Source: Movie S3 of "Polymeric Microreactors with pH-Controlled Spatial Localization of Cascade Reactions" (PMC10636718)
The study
The authors make cell-sized polymer vesicles (pGUVs) from the block copolymer PB-PEO, using a microfluidic chip with oleyl alcohol as the oil phase, and test them as synthetic, cell-free microreactors that can be addressed from outside. No living cells are present.

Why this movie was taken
To follow vesicles and their contents after the outer medium is made acidic. In the matching experiment in the text, vesicles are loaded at pH 10 with two polyelectrolytes, DEAE-dextran and carboxy-amylose (5 mg/mL each, in 300 mM HEPES), placed in 300 mM NaCl, and the outer pH is lowered to 4; the exact conditions of this movie are not stated. Single greyscale panel, apparently transmitted light, with no fluorescent marker visible. The round outlines are vesicles; dark blurred spots and specks are not identified. The printed clock runs from 0 to about 29 min 45 s, about 5 s per frame. A scale bar is drawn at lower left, length not given.

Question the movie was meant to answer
Does the interior or size of the vesicles change after the outer pH is lowered, and if so, how and when?

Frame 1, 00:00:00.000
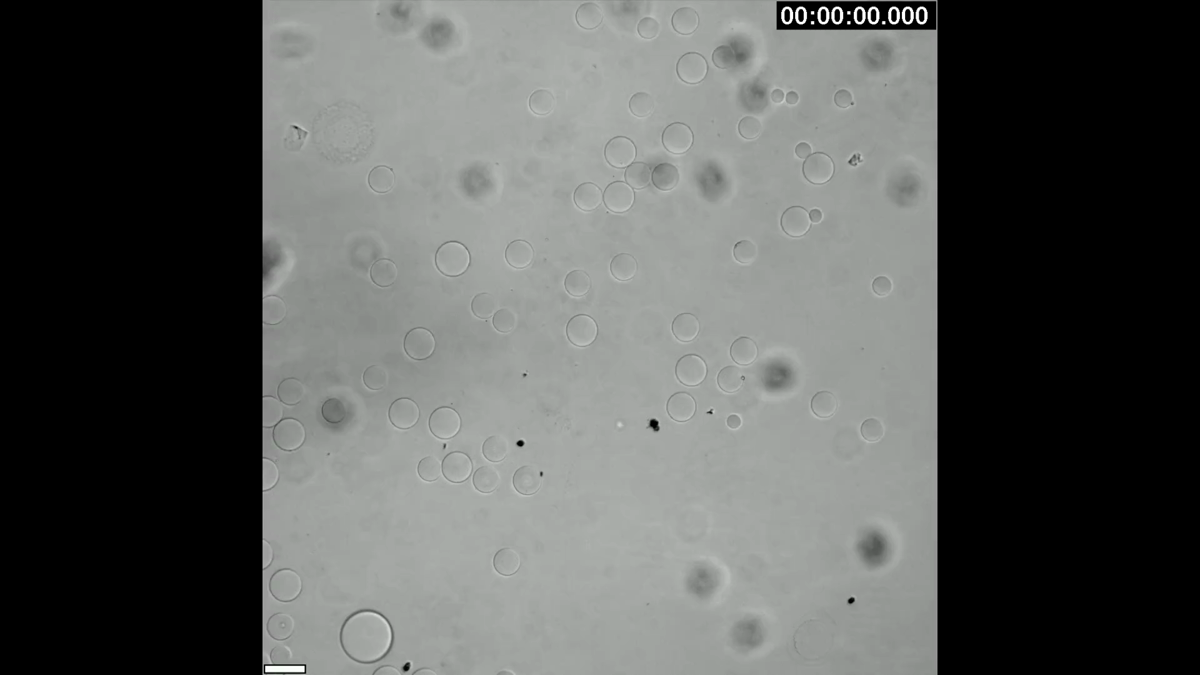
These synthetic vesicles are cell-sized compartments with no metabolism, pumps or channels: a PB-PEO membrane, with a hydrophobic polybutadiene core between hydrated PEO brushes, encloses a watery lumen. If the loading matches the experiment in the text, the lumen holds DEAE-dextran and carboxy-amylose. At pH 10 the carboxylates are negative but most DEAE amines are uncharged, so the polymers should stay mixed. Acid entering the lumen would protonate the amines, and the opposite charges could then drive coacervation, a condensation into polymer-rich droplets. At still lower pH the carboxylates would lose charge too, so coacervates might form only within a pH window. The experiment therefore tests whether protons or neutral acid can cross the membrane and overcome the HEPES buffer while the large polymers stay inside. Any osmotic imbalance would move water and change vesicle size.

At clock zero, most vesicles are intact, with smooth, round outlines and no obvious shrinkage or collapse. Their lumens are mostly as even and pale as the medium, consistent with dissolved contents; a few contain a small speck, whose identity is unclear. Most are similar in size, with some smaller and one much larger. The dark blurred bodies lie out of focus and may be residual oil. The frame does not show when acid was added, so zero may not be the moment of acidification.

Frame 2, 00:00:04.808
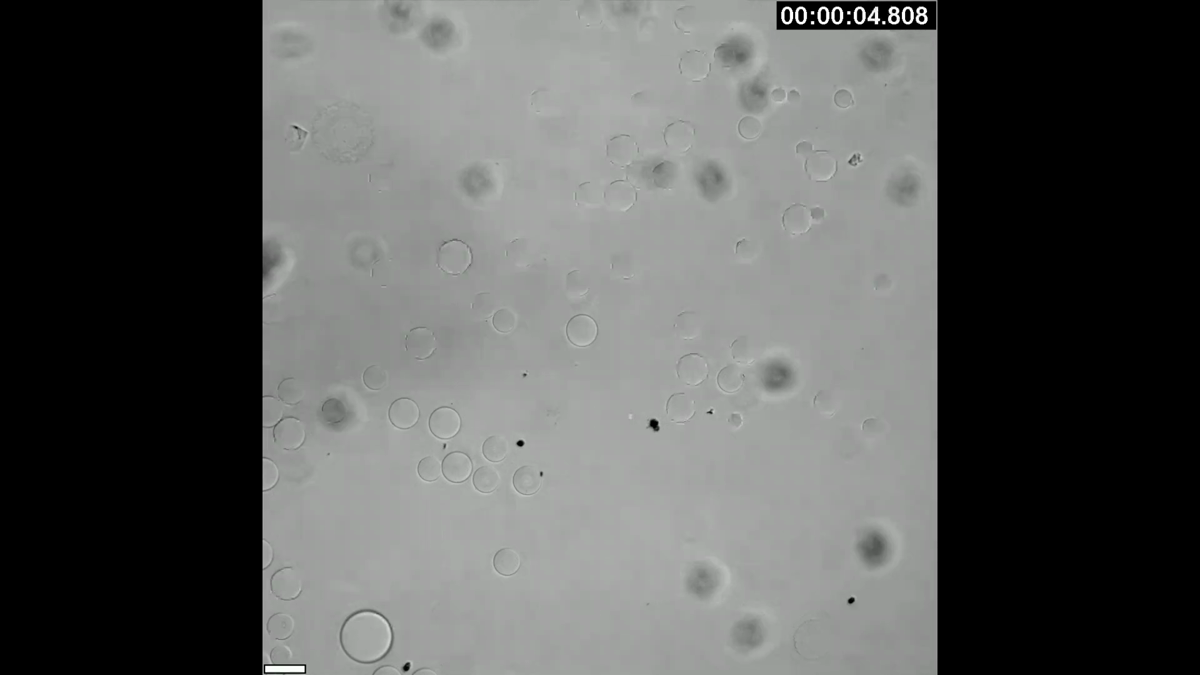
The vesicles show no clear response in these first five seconds: those that can still be traced keep their size and round shape, and no new droplets or darkening appear in their lumens. The outlines that look broken or missing are best read as video compression of faint, slightly moving edges, so they are not evidence that membranes opened or dissolved.

Many vesicles in the upper half have shifted slightly in the same direction, while the out-of-focus bodies and dark debris stayed put. The vesicles there are therefore probably loose and carried by weak residual flow, perhaps from adding or mixing the outer solution. Several lower vesicles barely moved, so they may be resting on or lightly stuck to the chamber floor.

A quiet lumen this early is unsurprising if acid must first diffuse to the vesicles, cross the membrane and titrate the internal buffer. It does not show whether protons have begun to enter.

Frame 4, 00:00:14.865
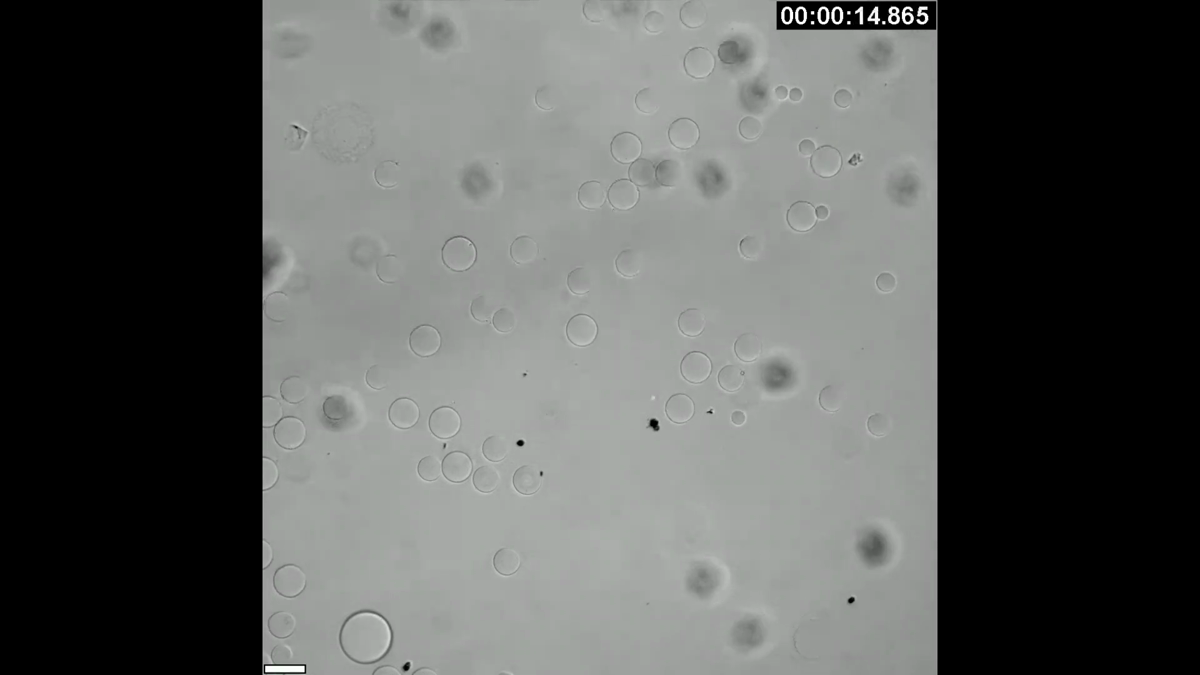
The vesicles still show no response at about 15 seconds: their membranes remain closed and round, diameters are unchanged within what can be resolved, and lumens stay even, with no new droplets or general darkening. The outlines that looked broken are continuous again on the same vesicles, which supports the earlier reading that no membrane had opened. The specks now clearer at a few rims cannot be called coacervates, since the sharper picture alone could reveal them.

Slow drift continues in the same direction, by only a fraction of a vesicle diameter, while some vesicles lower down stay put. This again fits weak flow acting on loose vesicles beside settled or stuck ones. Touching vesicles keep separate, unflattened outlines, so they are not fusing or adhering strongly, probably because their hydrated PEO brushes repel each other.

Either too little acid has entered to condense the polymers, or any early condensates are too small to see.

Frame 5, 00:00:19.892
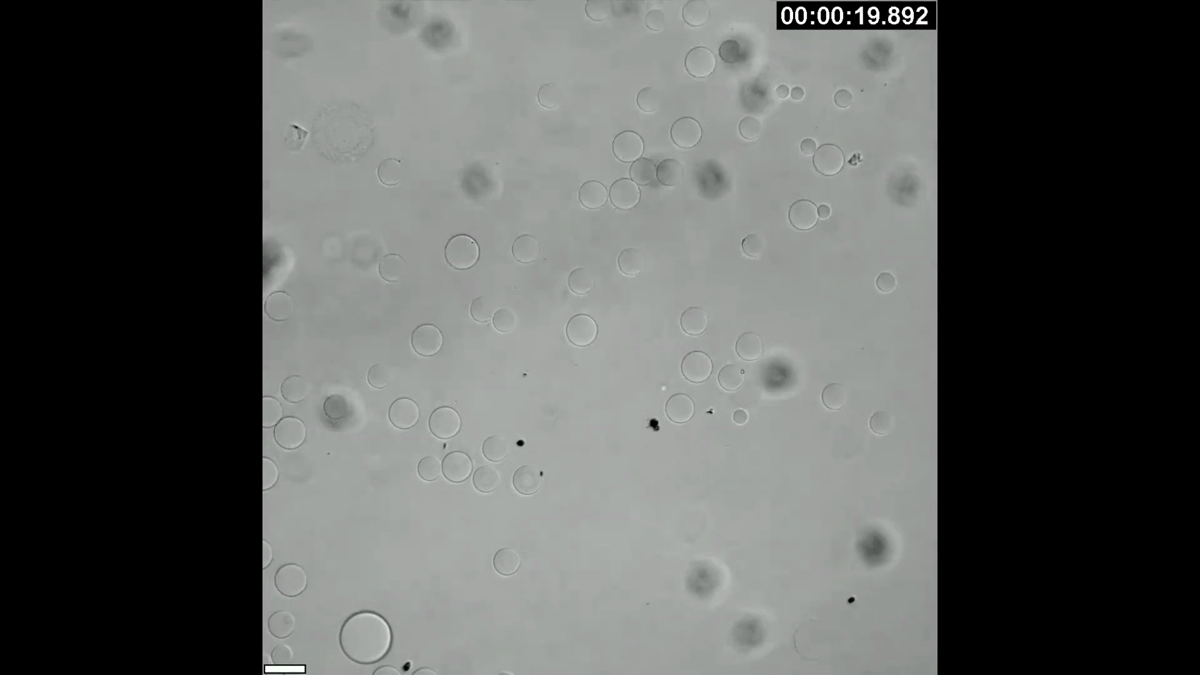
The vesicles still show no response at about 20 seconds. Their membranes stay closed and round, their diameters are unchanged within what can be resolved, and no lumen has gained droplets or become cloudy. No large, rapid water flux is evident, but 20 seconds is short: PB-PEO membranes are generally less water-permeable than lipid bilayers, so a modest osmotic imbalance could take longer to show. Partial titration of the internal buffer would also be invisible here.

The loose vesicles keep drifting slowly in the same direction, while several lower ones remain in place, so weak flow still explains the motion. Specks on or near a few rims travel with their vesicles, which suggests they are attached to the membrane or held inside rather than floating past. They were present before this interval, so they are not new condensates. Some neighbouring small and large vesicles move together, but shared flow could explain this without adhesion.

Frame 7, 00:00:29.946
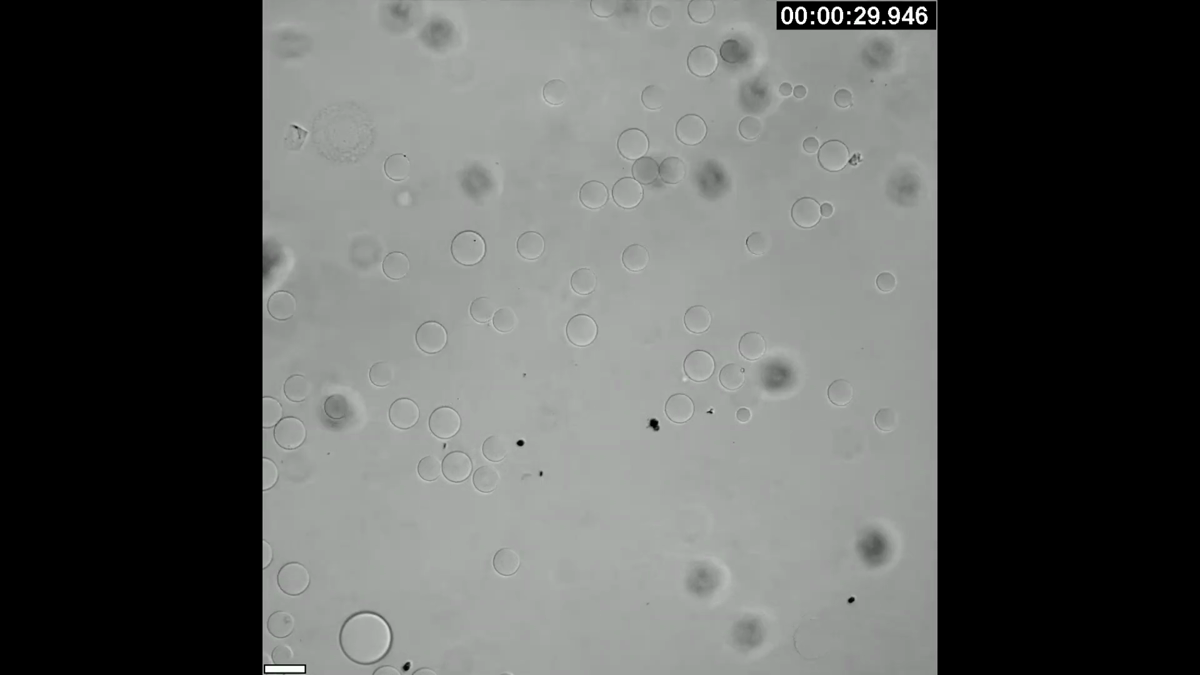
One settled vesicle has probably burst. In the lower cluster, the vesicle beside a dark speck was intact at about 20 s, with a faint round feature inside, and is now gone except for a small curved fragment. Its neighbours did not move, so drift is an unlikely explanation. A pore in the membrane probably grew until the shell collapsed and the lumen contents dispersed, all within about 10 s. The speck stayed in place, so it is probably fixed to the floor rather than attached to this membrane.

The cause is open: no swelling was visible beforehand, and adhesion to the floor, a local membrane defect or osmotic stress could each have contributed. A single loss does not show an effect of acid.

The other traceable vesicles keep their size and even lumens, with no new condensates. The loose ones still drift, and one has been carried up against stationary debris without visibly deforming.

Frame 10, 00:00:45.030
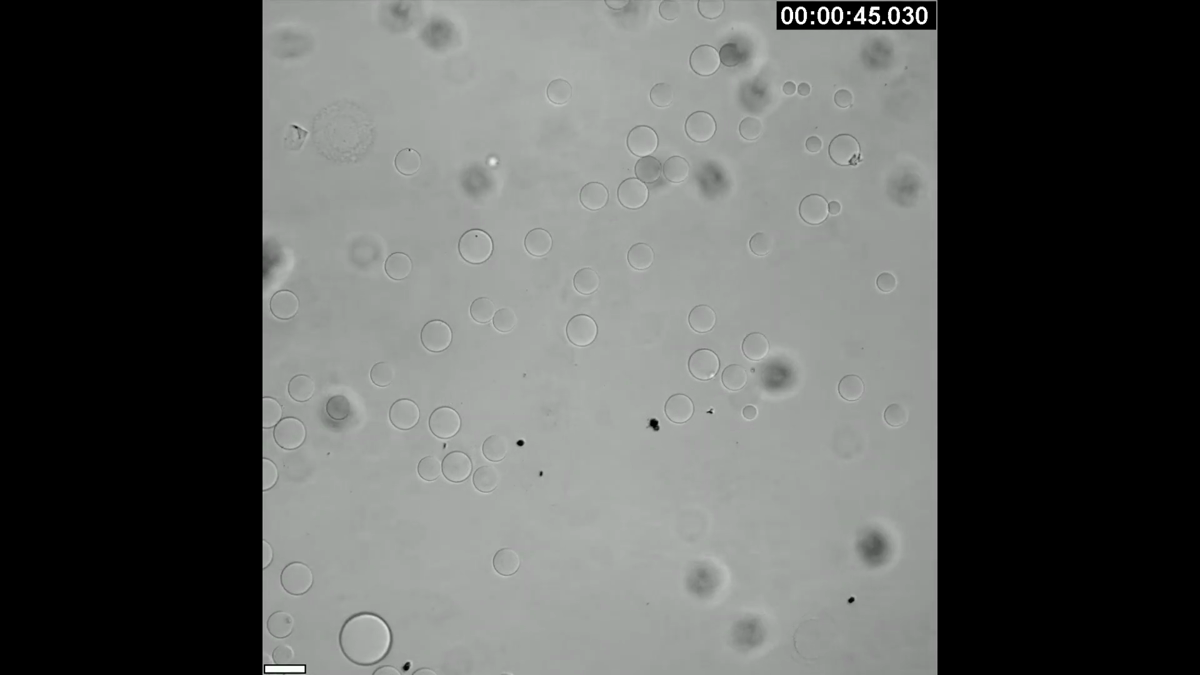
The vesicles still show no condensation at about 45 seconds: no lumen has clouded or gained droplets. They are, however, beginning to lose water. Nine traceable shells stay round but are already about 1% narrower than at clock zero (0.7–1.6%), settled and loose ones alike, a change too small to see by eye. The burst vesicle's last curved fragment has disappeared, so its membrane has probably finished collapsing or been carried away. Its settled neighbours remain intact, so the loss is not spreading.

The flow continues. A bright, out-of-focus particle travels several times farther than the vesicles, as expected if fluid moves faster away from the floor, where friction slows them. The vesicle that reached the debris now overlaps it, still round, so it is probably sliding past at a different height.

One correction: the speck near the rim of a mid-field vesicle has moved away from it, so that speck was not attached. Two others do travel with their vesicles but shift around relative to the centre, suggesting rolling or mobile attachment. None is evidence of coacervation.

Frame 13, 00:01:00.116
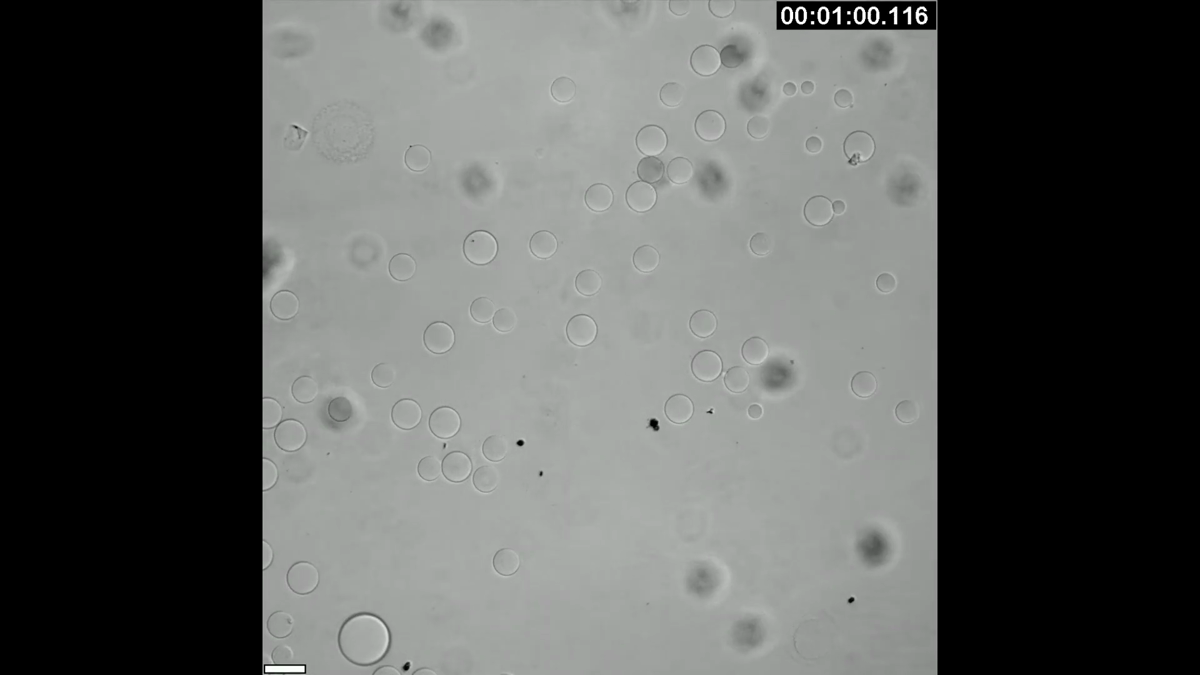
The vesicles still show no condensation at one minute: lumens remain even, no droplets appear, and no further vesicle has burst. Their slow narrowing continues, to roughly 1–2% below the starting diameter, so water is probably leaving before any visible change in the polymers. Any acid that has entered is still too little to condense them visibly.

The interval says more about the shells. The vesicle caught on debris has advanced until the debris lies under its trailing side, and it stays round, which supports sliding past without its membrane snagging. In the cluster beside a dark body, vesicles on either side of the darker one move forward while it barely shifts, and two small neighbours separate slightly. These contacts are therefore weak, consistent with hydrated PEO limiting adhesion.

The two specks said to travel with their vesicles hardly moved this time as their vesicles advanced, shifting toward the trailing side. Vesicle rotation could explain this, but loose material above or below is also possible, so that earlier link is less certain.

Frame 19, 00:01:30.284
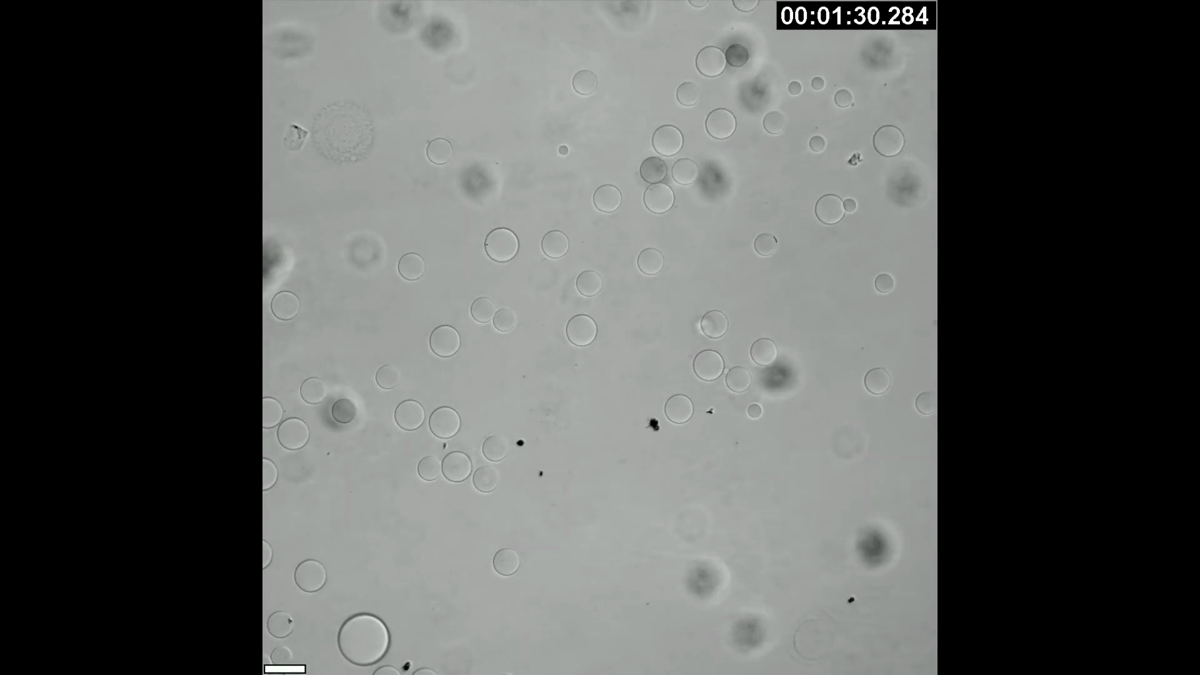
The vesicles still show no condensation at 90 seconds: no lumen clouds or fills with droplets, so any acid inside has not yet visibly condensed the polymers. Their shells keep narrowing, by about 2% since clock zero and up to 3% in some, which means roughly 5–9% of the lumen volume has been lost. The outer medium is therefore probably hypertonic to the lumens. The vesicle crossing the debris has now cleared it intact and round, confirming that its membrane was neither snagged nor torn.

Around the darker vesicle in the upper cluster, two neighbours slide well past while it barely moves, again showing weak contact between shells. The largest loose vesicle's inner speck advances with it but shifts to the trailing rim. That favours material inside or attached to a rolling shell, and weakens the earlier suggestion that it was loose.

One vesicle right of centre gains a dark arc at its leading rim. It could be a membrane-bound particle, residual oil or material rotating into view; a single rim deposit is not evidence of coacervation. The bright patch at another vesicle's rim is a fast, out-of-focus particle passing by, not a bud. A small vesicle has become sharp, probably by settling into focus rather than forming.

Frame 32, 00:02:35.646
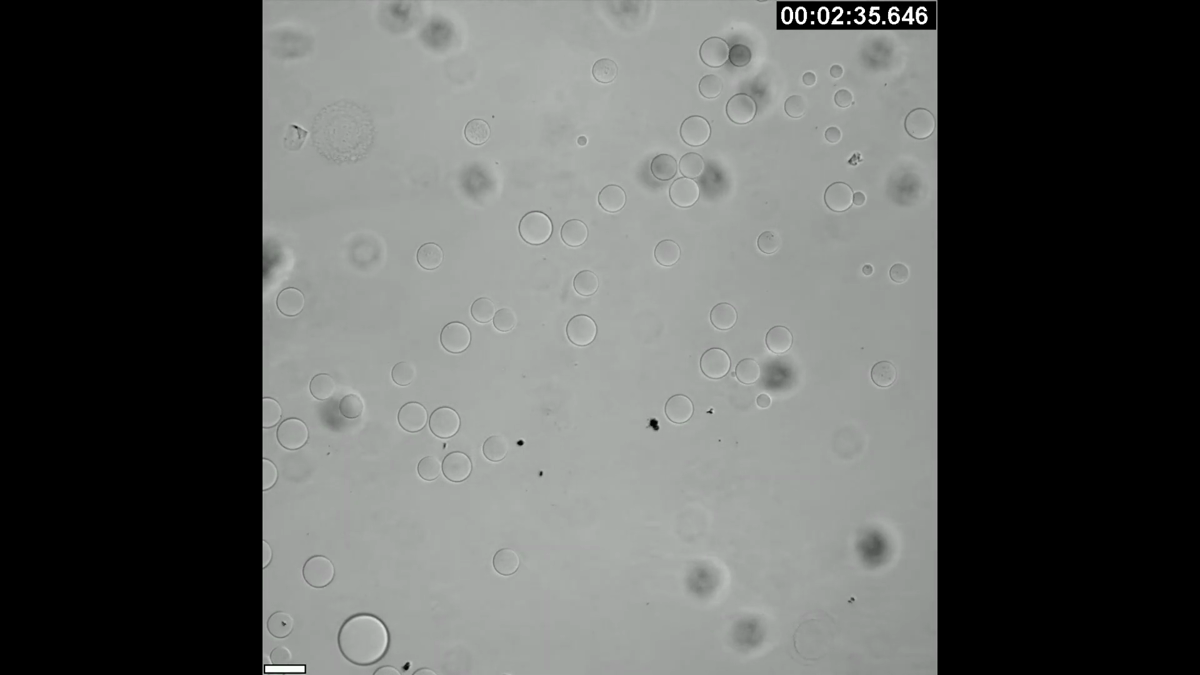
A few vesicles now show the first likely polymer response: their lumens turn grainy, with many fine dark specks across the interior. This is clearest in two loose vesicles in the upper left, which were even at 90 s, and grains are visible in the upper of the two by about 2:15. Another near the right edge is also speckled. Traceable shells are now 3–5% narrower than at clock zero, a volume loss of about 9–13%. That concentrates the contents only slightly, and even-lumened shells shrink in much the same way, so water loss alone is unlikely to explain the grains. If loaded as in the text, enough acid has probably entered to protonate DEAE-dextran, which then condenses with carboxy-amylose into small coacervates. Most lumens stay clear, including neighbours of similar size, so permeability, loading or local acid exposure probably varies.

A second settled vesicle in the lower cluster vanished within about 5 s, without visible graininess, probably by bursting.

The arc-bearing vesicle now has specks within its outline instead, perhaps through rotation, so it is weaker evidence.

One correction: the "darker" vesicle in the upper cluster owes at least part of its shade to an out-of-focus body beneath, because it pales as it moves off.

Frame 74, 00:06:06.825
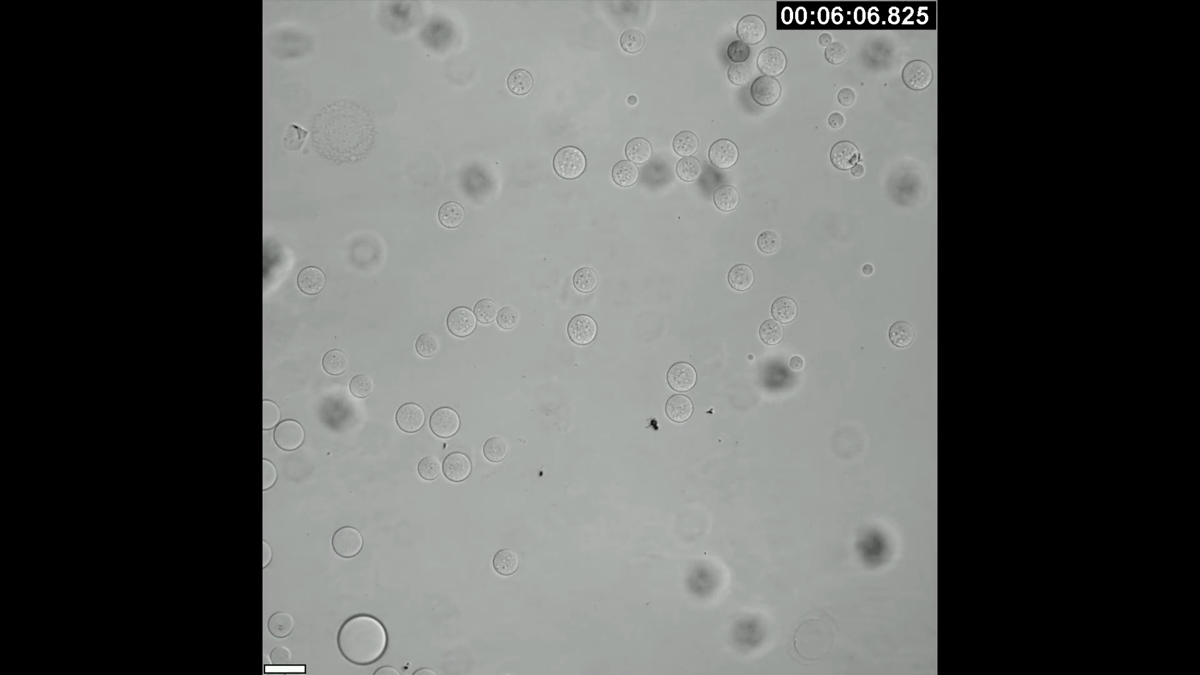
Condensation has spread through most of the vesicles, so the rare grainy lumens seen earlier were early responders. Several central vesicles had fine grains by about 3:46, and the larger shells beside them followed by about 4:20. By six minutes, many lumens hold fewer, larger droplets, as expected when young coacervates grow by coalescence or ripening. Shells have narrowed steadily to 5–7% below their starting diameter, so about 15–19% of the lumen volume has left. The narrowing runs smoothly through the onset of grains, so the polymers demix on top of a slow osmotic water loss that began earlier. If loaded as in the text, acid has probably protonated DEAE-dextran while carboxy-amylose keeps enough charge to bind it. Neighbouring shells stay separate.

The response is patchy: vesicles near the largest one and along the nearby edge remain clear or only faintly grainy. Larger vesicles have less membrane per volume of buffer to titrate, but some small ones there also lag, so acid probably arrives unevenly.

Several dark bodies outside the vesicles also shrink in place. The large speck by the lower cluster is almost gone by five minutes, and another is gone by about 3:20, while the small speck that touched the first burst vesicle does not change. Some outside material is probably dissolving in the altered medium; its identity is unknown.

